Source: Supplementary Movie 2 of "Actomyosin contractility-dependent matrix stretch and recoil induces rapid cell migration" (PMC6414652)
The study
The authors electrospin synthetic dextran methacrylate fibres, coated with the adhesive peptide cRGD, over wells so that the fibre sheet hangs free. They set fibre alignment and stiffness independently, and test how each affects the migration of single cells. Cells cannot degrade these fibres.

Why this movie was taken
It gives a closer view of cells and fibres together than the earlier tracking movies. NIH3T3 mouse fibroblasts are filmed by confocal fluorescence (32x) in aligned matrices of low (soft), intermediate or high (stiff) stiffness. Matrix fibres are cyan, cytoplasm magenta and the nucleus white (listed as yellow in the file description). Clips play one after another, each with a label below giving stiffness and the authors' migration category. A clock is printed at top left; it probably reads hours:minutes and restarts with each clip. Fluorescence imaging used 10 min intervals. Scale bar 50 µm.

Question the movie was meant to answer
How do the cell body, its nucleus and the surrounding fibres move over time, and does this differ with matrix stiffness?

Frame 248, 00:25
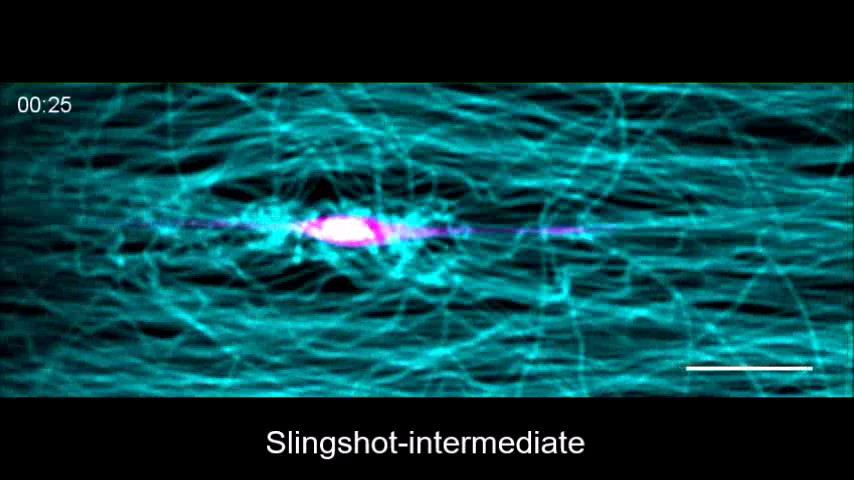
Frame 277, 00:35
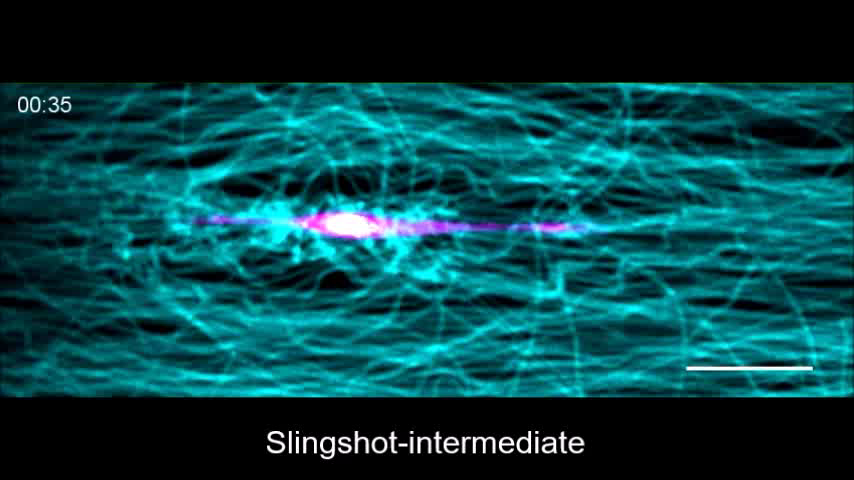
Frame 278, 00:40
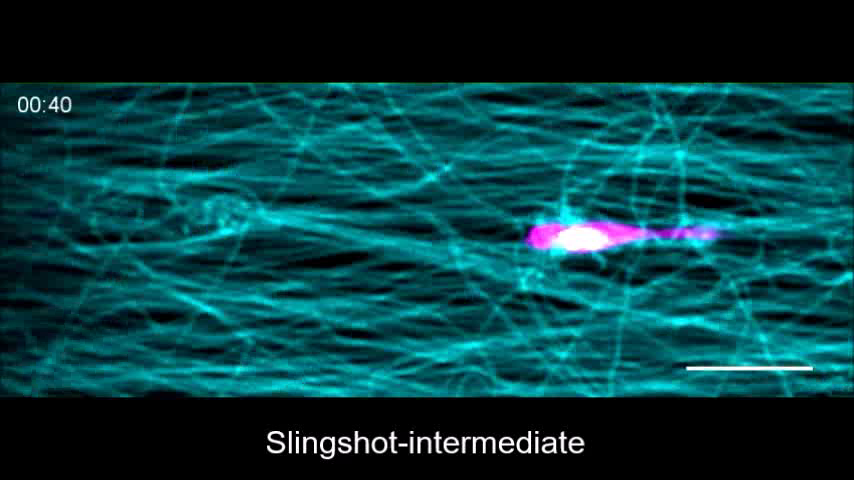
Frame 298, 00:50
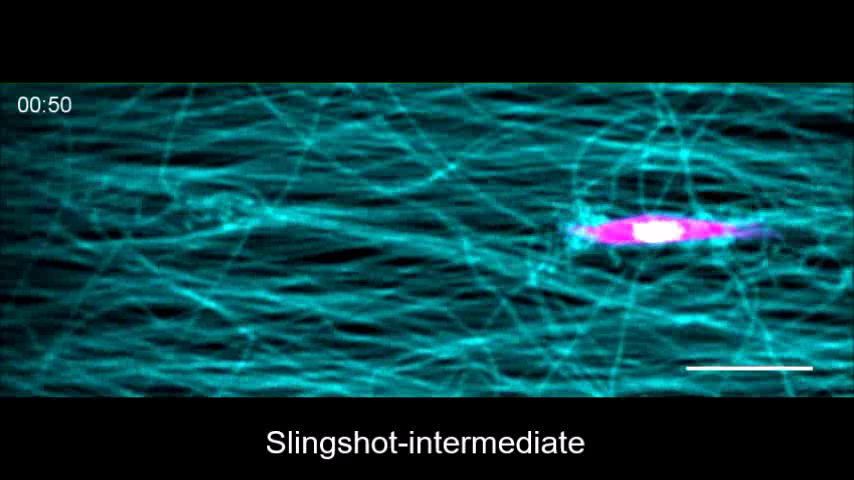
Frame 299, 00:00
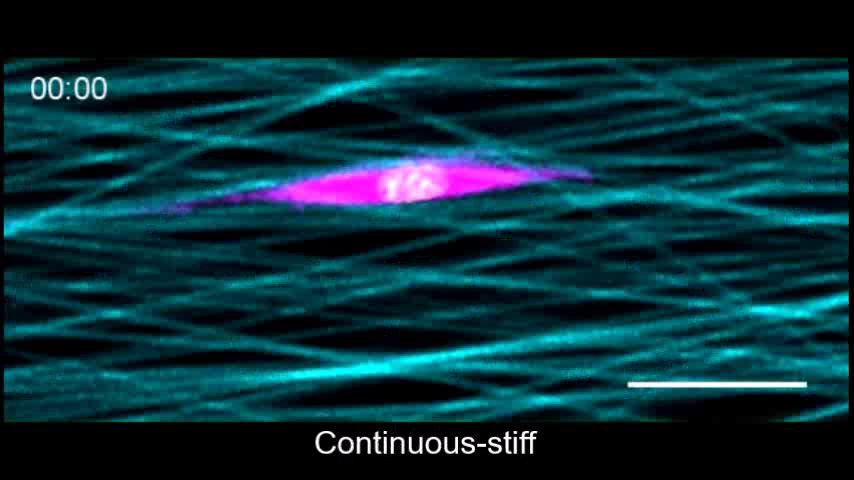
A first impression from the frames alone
Stored matrix strain carries the still-polarised front forward together with the released rear. Seen: between 00:35 and 00:40 the nucleus jumps about 90 µm, the rear end about 130 µm and the front tip about 50 µm, while the dense tangles and arched gaps beside the body disappear and strands ahead shift forward. Established: cell contraction alone shortens a cell and does not advance its tip, and actin protrusion is far too slow for tens of µm in seconds. Inference: the fibres ahead were stretched toward the cell, stayed gripped, and carried the front forward when the rear failed. The matrix would then act as an external spring and the cell would travel as cargo on its own adhesions. The cell keeps the same front afterward, so polarity survives the recoil.

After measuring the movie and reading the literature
Recoiling fibres carry a cell's front forward
When the back of a stretched fibroblast tears loose, its front end jumps forward along with fibres that spring back, as the authors of the study already reported, although only one of three cells shows nearby fibres moving as far as the front.

What could not be tested comes first: no movie follows the front adhesions and the fibres they hold across the release, and none cuts the rear with myosin blocked. The pulling itself is inferred.

A fibroblast in a springy fibre sheet stays stretched between two ends for more than half an hour, reeling in fibres. Then it jumps. The jump falls between two acquired images and is the only outsized change within the clip. The nucleus moves 91 µm, the front tip 53 to 57 µm and the visible rear about 133 to 143 µm, so the first reader's numbers hold. The cell ends at about half its visible length: part of the motion is forward shift, part is shortening from the rear. The stiff cell never steps more than 1.7 µm per image.

The forward tip jump appears in all four slingshot cells whose front is in view, one each in the main movie and Movies 3, 4 and 5. In a fourth extra movie the front is out of view. In the one cell filmed each second, the tip moves 12 to 17 µm, depending on threshold, within one frame, far too fast for protrusion.

Fibres near the front moved the same way in all three cells where they could be tracked, and those behind moved backward in the two with usable rear markers. But the distances agree in only one. In the bead movie, tip and neighbouring beads both move about 30 µm. In the main movie matched fibres move 11 to 29 µm against 55 for the tip; in Movie 5, mostly 3 to 12 against 40. Only neighbours that could be matched were measured, in 29 of 128 and 34 of 90 patches, and gripped fibres may move further. Some protrusion or slipping could also fill the gap. So recoil carrying the front is the best explanation, at about 80%, for these fibre sheets. In collagen the published frames look more like tail retraction.

'The same front survives' is weak: the cell had two long ends before release, and the paper's schematic says 'Repolarization'.

All of this is the source paper's main result. Fig. 3b shows this very cell, Fig. 4a plots beads recoiling from the old trailing edge, Supplementary Fig. 3b gives the direction of recoil, and the Discussion says cells 'were translocated by subsequent matrix motion'. Reviewers raised tail retraction and the authors answered.

A small lead remains: in one fast cell, carry comes first and rear-only shortening follows over four seconds. It holds at three low thresholds and weakens at a higher one.

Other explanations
1. Cell-borne elastic retraction only (Chen 1981, rigid glass). It predicts a still tip and still fibres. For: about 80 µm of shortening here, 47% loss of body-plus-tail length or more in Movie 5, and in collagen (Supp. Fig. 7) the change looks by eye like mostly tail retraction with a small front shift. Against: tip jumps in 4 of 4 cells, 17-57 µm. About 7% as sole cause in fibre sheets; near certain as a partner.
2. Actin protrusion in the 5-10 min gap. For: it could fill part of the shortfall between fibre and tip in the main movie and Movie 5, where the tip also moved about 6 µm in the interval before; the main-movie tip goes on 7-12 µm per image afterwards. Against: the advance within 1 s in 1 of 1 fast movie. About 5% as main cause; plausible for 5-20 µm.
3. Slip or straightening of a front extension along fibres without equal fibre recoil. For: the same shortfall. Against: Movie 4 beads keep pace with the tip. About 6%.
4. Drift, splice or another cell moving the sheet. Against: static left edge, opposite motion either side of the old rear. About 2%.

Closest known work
PMC6414652 (source, opened): nearest known paper, with the same mechanism, the same cell, and beads ahead of and behind the rupture. Left as new: only separate tip and rear numbers, and a one-cell hint of two-step timing.
Chen 1981, J Cell Biol 90:187 (not found by search; known only through): abrupt rear detachment of fibroblasts on glass, spring in the cell, no deformable substrate.
PMC9982589 (not opened; abstract seen): cells on single suspended fibres, tip-to-nucleus actin coupling; no matrix recoil in the abstract.
PMC6863396 (not opened; abstract seen): rear retraction in 3D matrix through caveolae and RhoA.

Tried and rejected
Patch correlation in Movie 3 was unusable across the jump because aligned fibres look alike lengthwise. A red-channel threshold failed for the thin tail and was replaced by blue minus green. The body bounding-box front of a check jumps with threshold in the slingshot clip and was not used. Bead matches at the right edge (-31.7 µm) are false, since the true partners leave the field. My first by-eye tip estimate for Movie 5 was replaced by a measurement, which agreed on the tip (40 µm) but showed that surrounding fibres moved far less. 'Polarity survives' was not accepted as shown. Extending the claim to collagen was dropped after Supp. Fig. 7. Searches found no later report of matrix-recoil migration.

